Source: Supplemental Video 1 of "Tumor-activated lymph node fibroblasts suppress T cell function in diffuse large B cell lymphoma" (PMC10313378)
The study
The authors use human patient samples and a mouse model to ask how diffuse large B cell lymphoma (DLBCL) affects fibroblastic reticular cells (FRCs), the specialised fibroblasts of lymph nodes, and how these fibroblasts affect T cells. FRCs are grown from non-malignant reactive lymph nodes and used unconditioned, or after co-culture with lymphoma B cells.

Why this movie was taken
FRCs are a substrate on which T cells migrate. Human CD3+ tumour-infiltrating lymphocytes (TILs) were placed on a 2D monolayer of unconditioned FRCs; this is the control for a matching movie with lymphoma-conditioned FRCs. Single greyscale transmitted-light panel, no fluorescent marker visible. A red arrow is overlaid and its position differs between the first and last frames; its meaning is not explained. Imaging time 1 h; frame interval not given and no clock printed. The white bar at top right is a scale bar, length not given.

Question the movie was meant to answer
How do TILs behave on unconditioned FRCs, in terms of movement and cell shape?

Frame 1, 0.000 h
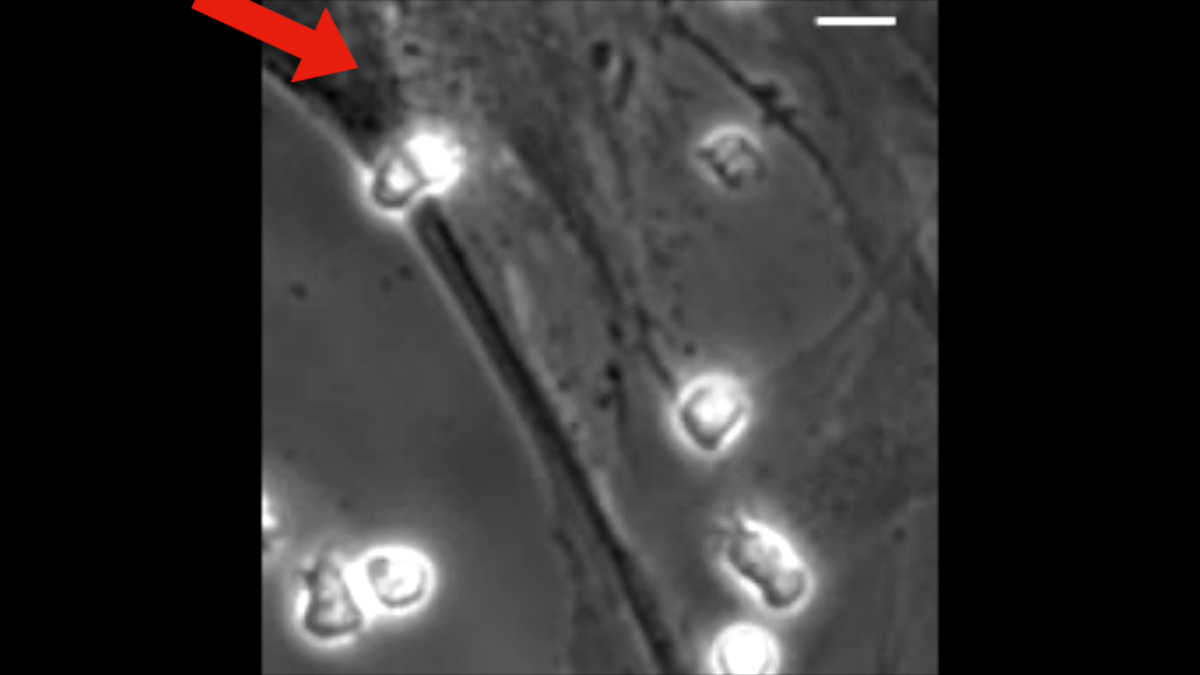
Fibroblastic reticular cells (FRCs) form the scaffold of the lymph node's T-cell zone and make the chemokines CCL19 and CCL21. From other work on cultured lymph-node stroma, CCL21 polarises T cells, while LFA-1 binding to stromal ICAM-1 is needed for movement but not for polarity (PMC4865483). A crawling T cell pushes an actin-rich front forward while myosin contracts its rear, so polarised shape reports an active motor but not, by itself, migration. Here CD3+ tumour-infiltrating lymphocytes (TILs) meet FRCs that have never been conditioned by lymphoma, which sets the baseline for what the fibroblasts normally support.

The FRCs are broad, thin and well spread, with granular cytoplasm and long aligned borders. One long FRC edge flanks a smooth area that is either cell-free or covered by very thin lamella. The TILs are far smaller and thicker, hence their bright phase halos, and they are already in mixed states. Some are compact and round, probably unpolarised or loosely attached. One is elongated with a ragged, ruffled end, and another is wedge-shaped beside a round neighbour, both suggesting active cortical actin. One TIL with a weak halo seems flatter, perhaps spread on or slipping beneath an FRC. Two more touch at the FRC edge, where the arrow points. A single frame cannot show which are moving, or which end leads.

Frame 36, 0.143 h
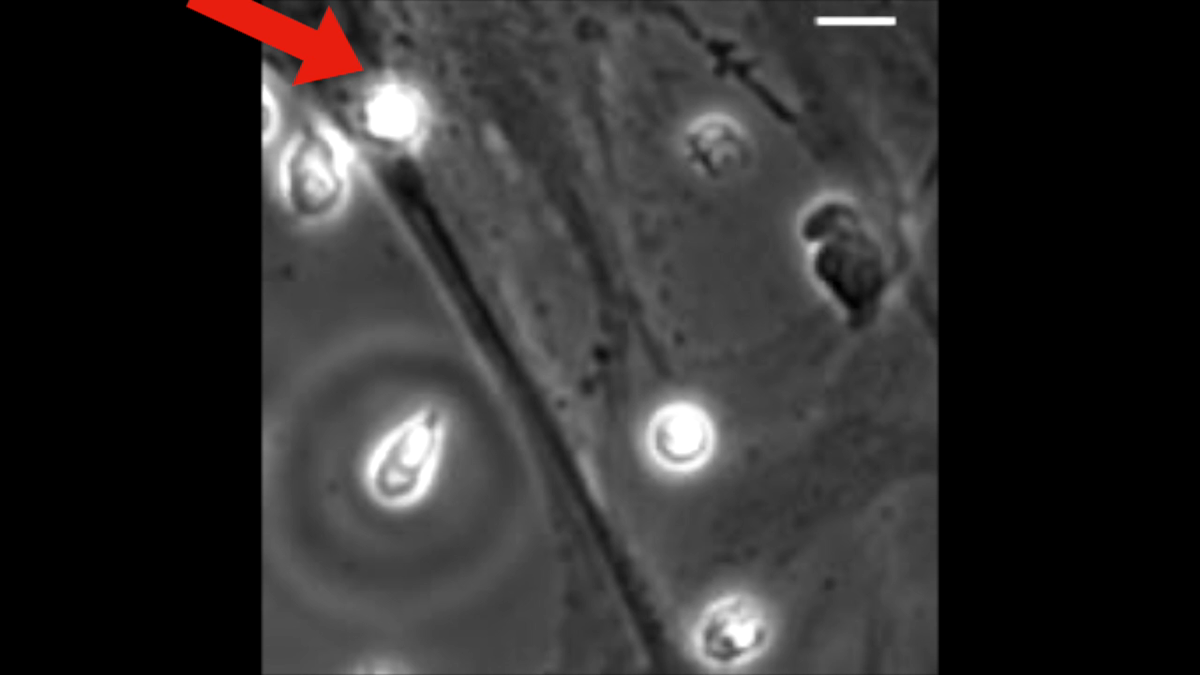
The unconditioned FRCs support fast but uneven TIL motility, with some cells crossing several body lengths in about nine minutes while others hold their place. Two TILs travel up over the FRC sheet as elongated, irregular cells, brush past the weak-halo TIL and part. The smooth-area pair heads for the long FRC edge, switching between wedge, round and elongated forms. Such reshaping probably reflects repeated actin protrusion and myosin contraction. Rounding along the way suggests brief loss of polarity, although medium flow could help carry loosely held cells.

One TIL stops at an FRC border and, by the current frame, has lost most of its halo and turned phase-dark. It has probably squeezed beneath the FRC; in endothelial cultures, phase-dark lymphocytes are counted as lying just below the layer (PMC3878567). Strong flattening on top is possible too. The weak-halo TIL and the bright TIL at the FRC edge barely move, suggesting firmer attachment. A round TIL that was not there at first, perhaps just landed from the medium, shifts about one body length over the sheet, then stops and stays round, apparently unpolarised.

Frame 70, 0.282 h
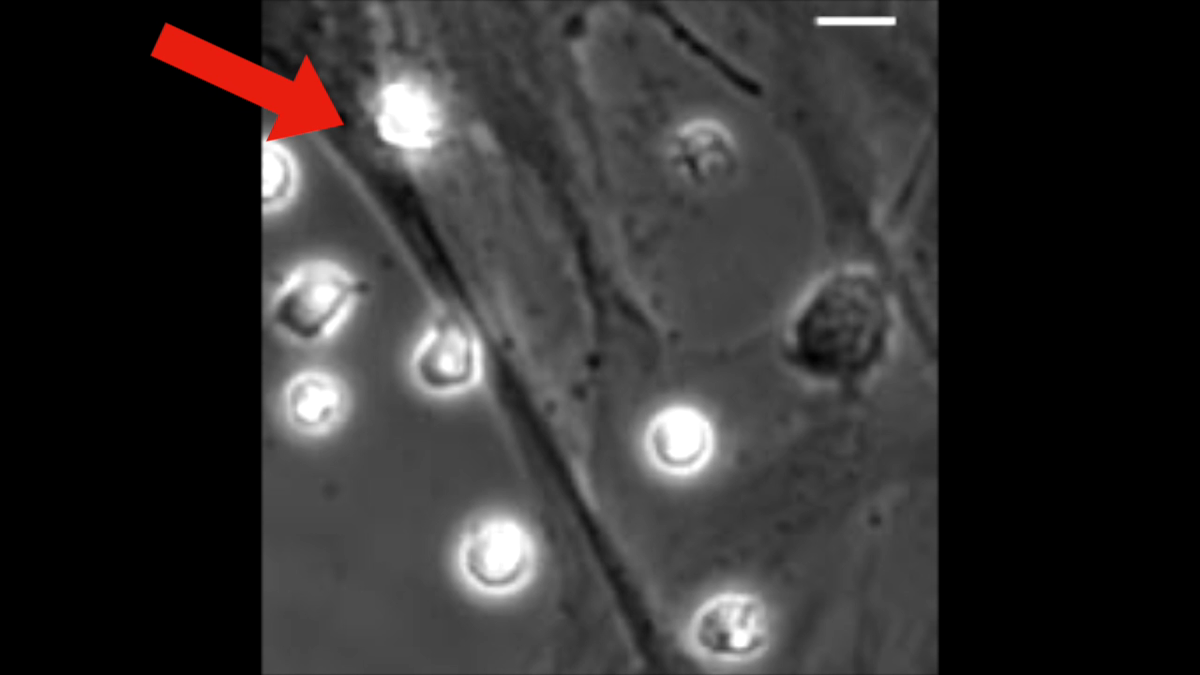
The TILs now use the FRC borders as places to stop and probe. The teardrop-shaped TIL crosses the smooth area quickly, reaches the long FRC edge, then stays there for several minutes. It keeps changing from round to lobed to wedge-shaped, so its cortex is still active and adhesion to the FRC probably holds it. A newly arrived round TIL approaches the same edge with a small, transient protrusion on its advancing side, which favours active crawling over drift. A TIL that had been pressed against the edge instead leaves it, so contact is reversible.

The phase-dark TIL has not simply gone under for good, because it switches between bright and compact and dark and spread, and is once half dark, half bright. It probably slips partly beneath the FRC border and re-emerges, though repeated flattening on top could look similar. The round TIL on the sheet and the weak-halo TIL still barely move.

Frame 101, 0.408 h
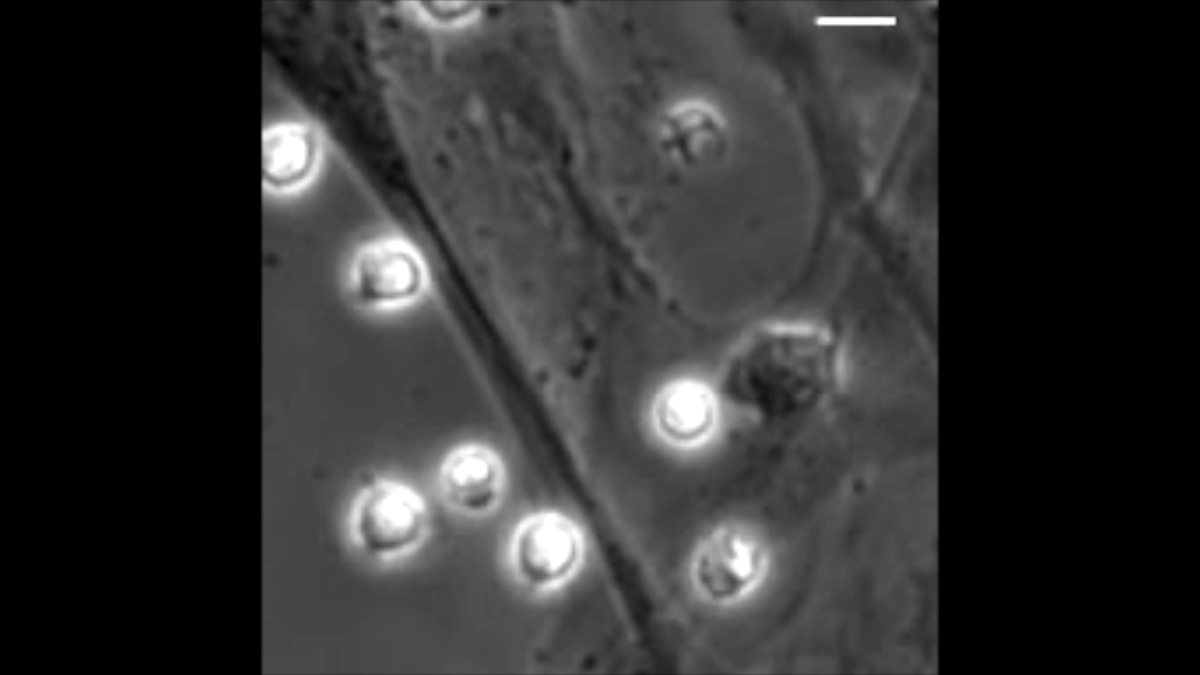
The TILs keep polarising and crawling in different directions, which argues against medium flow as the main driver. On the smooth area, the large TIL keeps a dark knob at its rear, probably a uropod where myosin pulls in the trailing end, as it bends into a crescent and then rounds up. It travels several body lengths behind a small round TIL, touching it on the way. The small cell changes little, so it may be crawling weakly or be pushed or tethered; the two end up slightly apart.

Meanwhile another TIL slides the opposite way along the long FRC border, alternating between angular and round, so the border seems to be a track as well as a stopping place. A round TIL nearing that border extends a thin process toward it and soon loses it. The bright TIL on the FRC sheet deforms and then moves out of view.

The phase-dark TIL now stays dark, ragged and mobile until it meets the nearly stationary round TIL, consistent with sustained spreading on or beneath the FRC.

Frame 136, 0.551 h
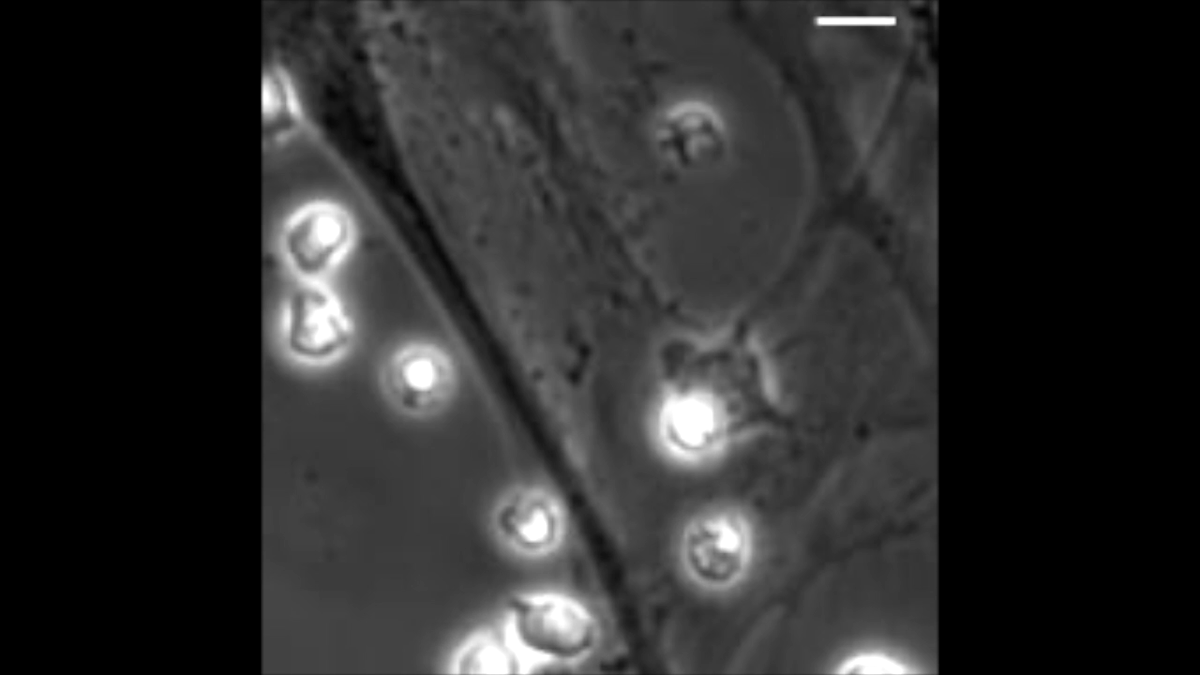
The TILs keep crawling while making repeated short contacts with one another on an FRC layer that barely changes shape. On the smooth area, the large TIL pushes between the small TIL and the round one by the FRC border, and all three cluster briefly. It then elongates toward the border, keeping its uropod-like knob for a time, and moves on beside the round TIL. The small TIL stays behind, then shifts along the border. This favours weak, reversible tethering over a lasting conjugate.

The phase-dark TIL presses against the round TIL, then flattens around or partly beneath it, becoming thinner and drawing out pointed corners. These corners probably mark adhesions that hold while the cortex contracts between them. The round TIL stays compact and in place, so contact has not visibly polarised it.

The TIL sliding along the border slows and drifts off it, still reshaping. A round TIL appears abruptly nearby, probably settling from the medium, since out-of-focus rings just before suggest floating cells; some arrivals are therefore not migration.

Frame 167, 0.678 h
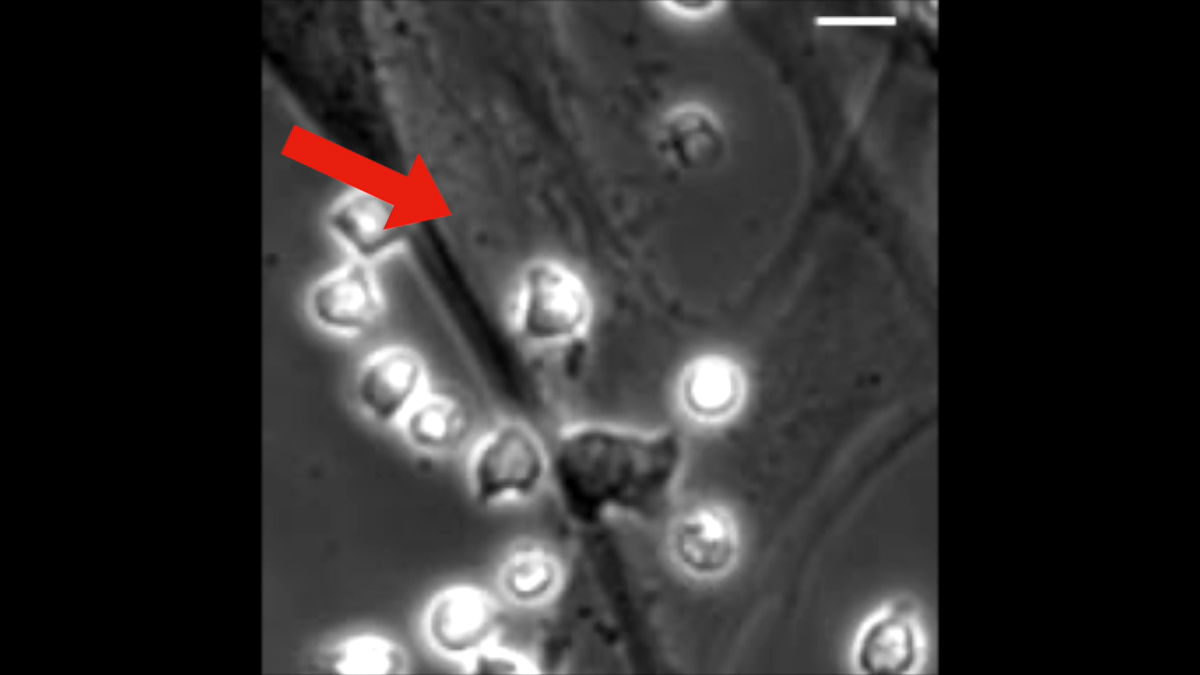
TILs can crawl across the FRC surface itself, and the arrow tracks one doing so. This TIL appears abruptly over the long FRC border, very bright and elongated, perhaps newly settled from the medium or having just crossed the edge. Within about six minutes it covers two to three body lengths, rounding up partway and then repolarising with a broad front and a narrow rear. That fits alternating protrusion and rear contraction on a permissive substrate.

The phase-dark TIL ends its long contact with the round TIL. It first gathers up against its partner, then slides out toward the long FRC border and spreads there, its rear drawn into points. The round TIL shifts only slightly and stays unpolarised, so the contact was reversible.

On the smooth area, TILs arrive one after another and form a loose line beside the same border, several of them wedge-shaped or trailing thin processes. The border probably gathers them through adhesion or chemokine, though defocused rings again show cells floating overhead, so settling adds to the numbers.

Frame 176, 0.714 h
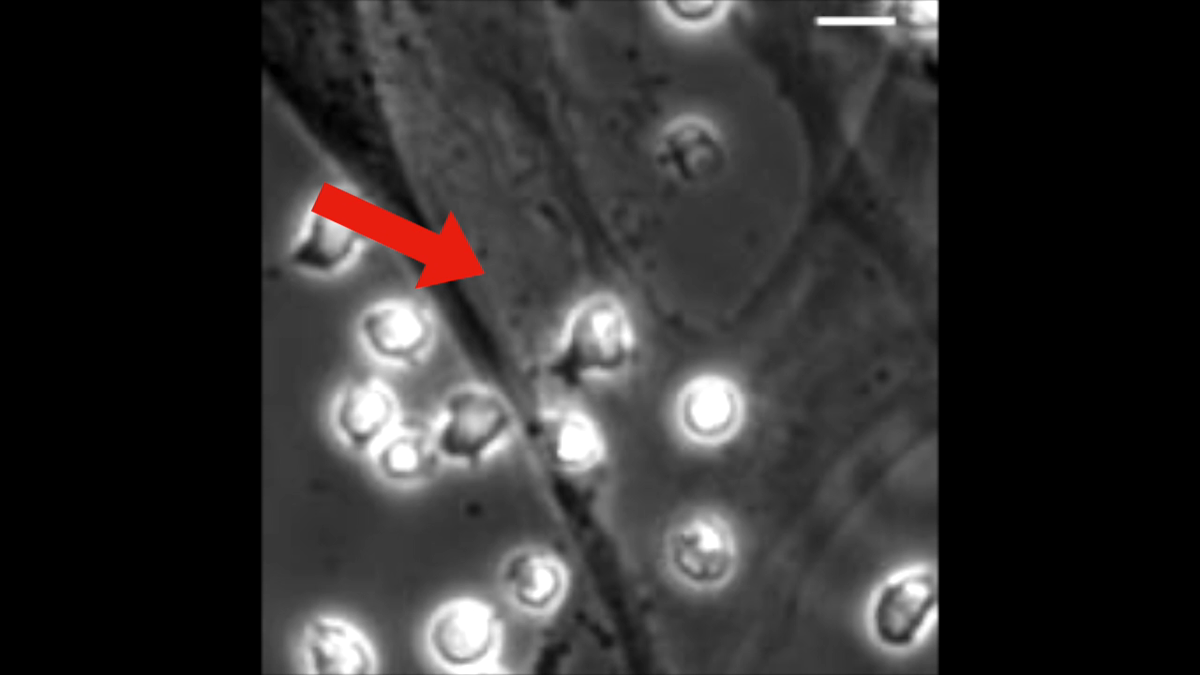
The phase-dark TIL abandons its spread form within about two minutes. It first pulls in its pointed corners, becoming smaller and rounder but still dark, then a bright, compact cell occupies its place at the FRC border. This is most likely the same cell, releasing its adhesions and either contracting on top or re-emerging from beneath the FRC. Spreading is therefore a reversible state.

The arrow-tracked TIL advances less than one body length over a dark, nearly fixed spot. That spot was on the FRC before this TIL arrived, so it is probably a cluster of FRC granules rather than a foot anchoring the cell. By the current frame one flank of the TIL is drawn out toward it, so a small side foot overlying the granules remains possible, but slow detachment cannot be inferred from the spot.

On the smooth area, the line of TILs loosens into a cluster. One TIL moves toward the border, another crawls back along it as a lobed cell, and a touching pair retreats together, so border contact does not trap them. The round and weak-halo TILs still hold their shape and place.

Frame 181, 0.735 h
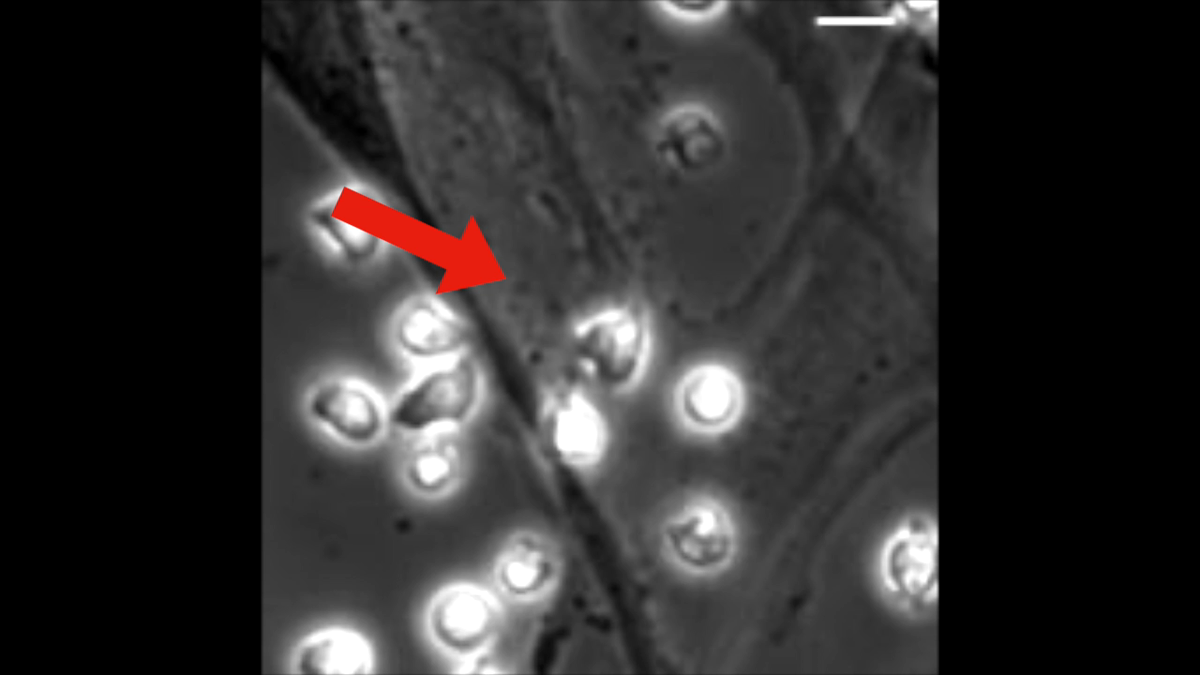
The arrow-tracked TIL moves on from the dark FRC granules it lay beside. Its body has moved about half a body length away from them, becoming more compact and curved, and the flank drawn out toward them has been pulled in. This fits withdrawal of a side extension and rear contraction, and a small bright bump left on that side could be a membrane bleb. The granules are no longer clear in their old place, so the passing TIL may have displaced or hidden them. Only one new image falls in this interval, so the order of these changes is unresolved. The arrow keeps moving while the image is held, so its motion does not measure the cell's speed.

On the smooth area, the touching pair has separated. The wedge-shaped TIL seems to have left the border, elongating with a pointed end directed away from it, while its upper neighbour moved toward the border and now touches it. Contacts thus keep being exchanged. The formerly phase-dark TIL stays bright and nearly in place. The round and weak-halo TILs shift only with the whole field.

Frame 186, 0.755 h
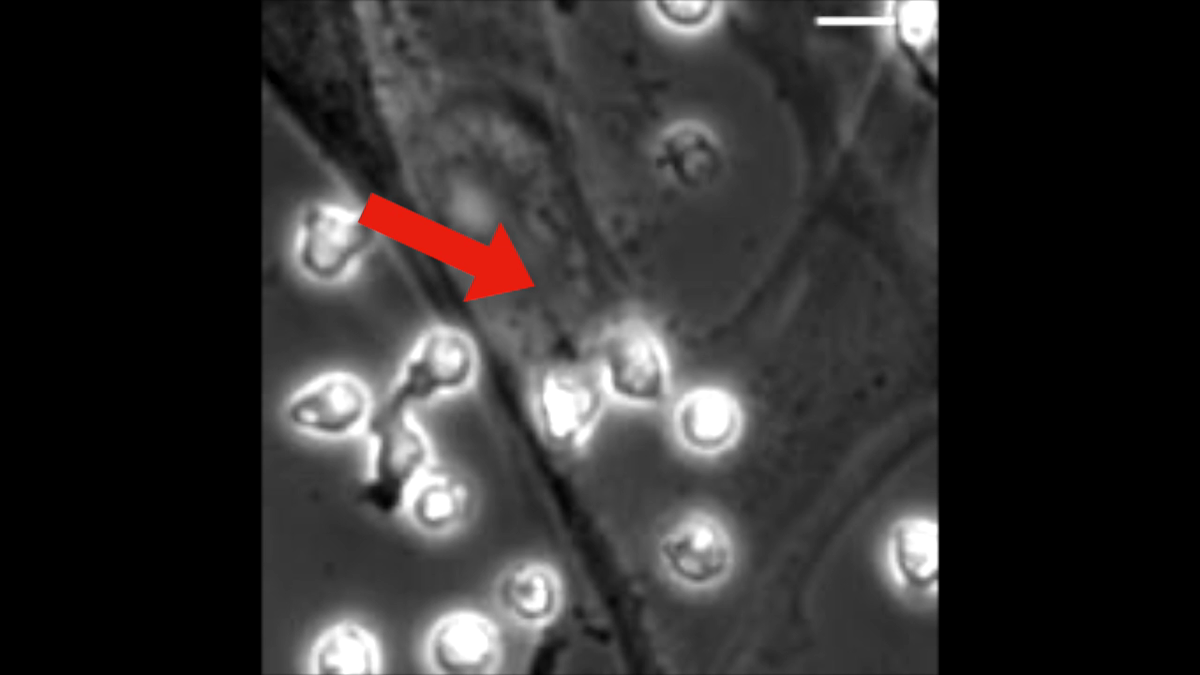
The smooth-area TILs stay strongly polarised while in contact. The wedge-shaped TIL seems to have stretched away from the FRC border into a narrow body ending in a dark, flat foot, and a thin dark strand now links it to the upper TIL, which has slid along the border. The strand is probably a trailing uropod or membrane tether stretched as the two part. The foot could be a new leading lamella or an adhesive rear. The movie again holds one image until a single step at the end, so order and speed are unresolved.

On the FRC sheet, the arrow-tracked TIL moves a further part of a body length toward the stationary round TIL, its bump gone. The formerly phase-dark TIL resumes crawling and lies against it, again angular, so its compact state was a pause. The blurred arc and spot over the large FRC probably come from a floating cell overhead. The round and weak-halo TILs remain essentially in place.

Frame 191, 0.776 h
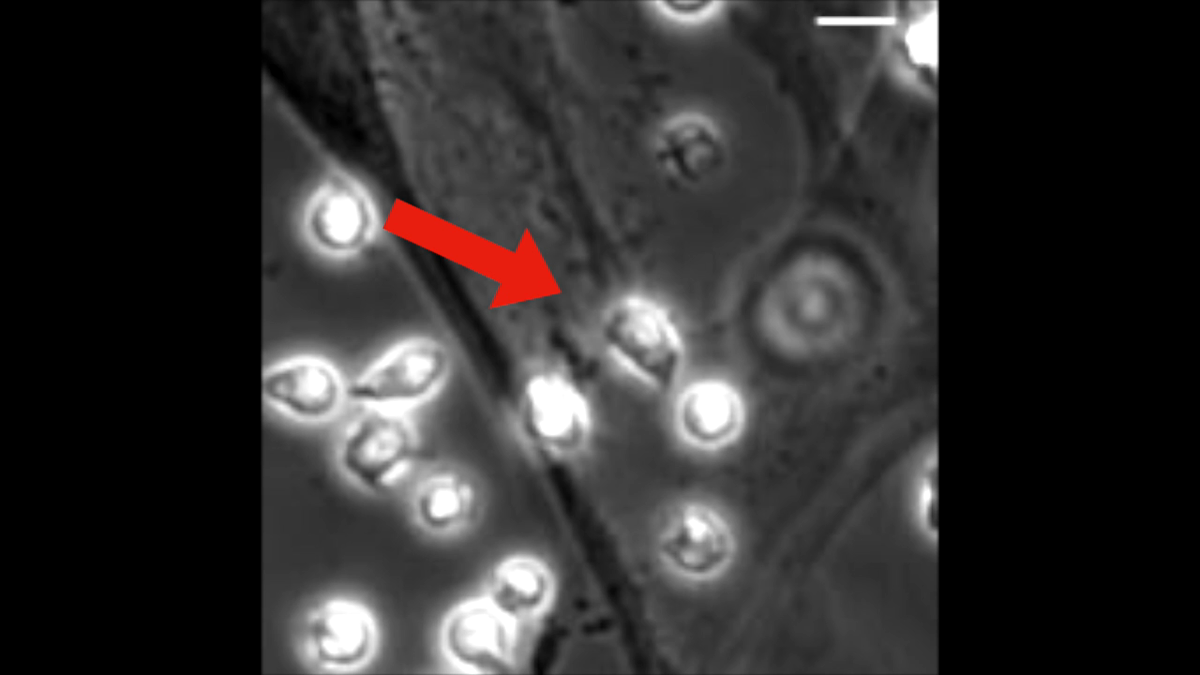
The smooth-area TILs let go of one another and pull in their long extensions, so the stretched contact was another short-lived one. The strand is gone. The upper TIL is now a teardrop lying off the FRC border, its tapered end pointing where the strand ran, suggesting that it owned at least part of it, probably as a uropod or thin process. Its lower partner is compact, with no dark foot, and has not advanced to where the foot lay. This favours a retracted adhesion over a leading lamella. A single step after a held image leaves the order unresolved.

On the FRC sheet, the arrow-tracked and formerly phase-dark TILs have separated. The former draws a dark point toward the stationary round TIL, while the latter is compact and bright at the border. The TIL farther up the border has rounded beside it. The sharp defocused ring over the FRC, replacing the earlier blurred arc, supports floating cells overhead. The round and weak-halo TILs hold position.

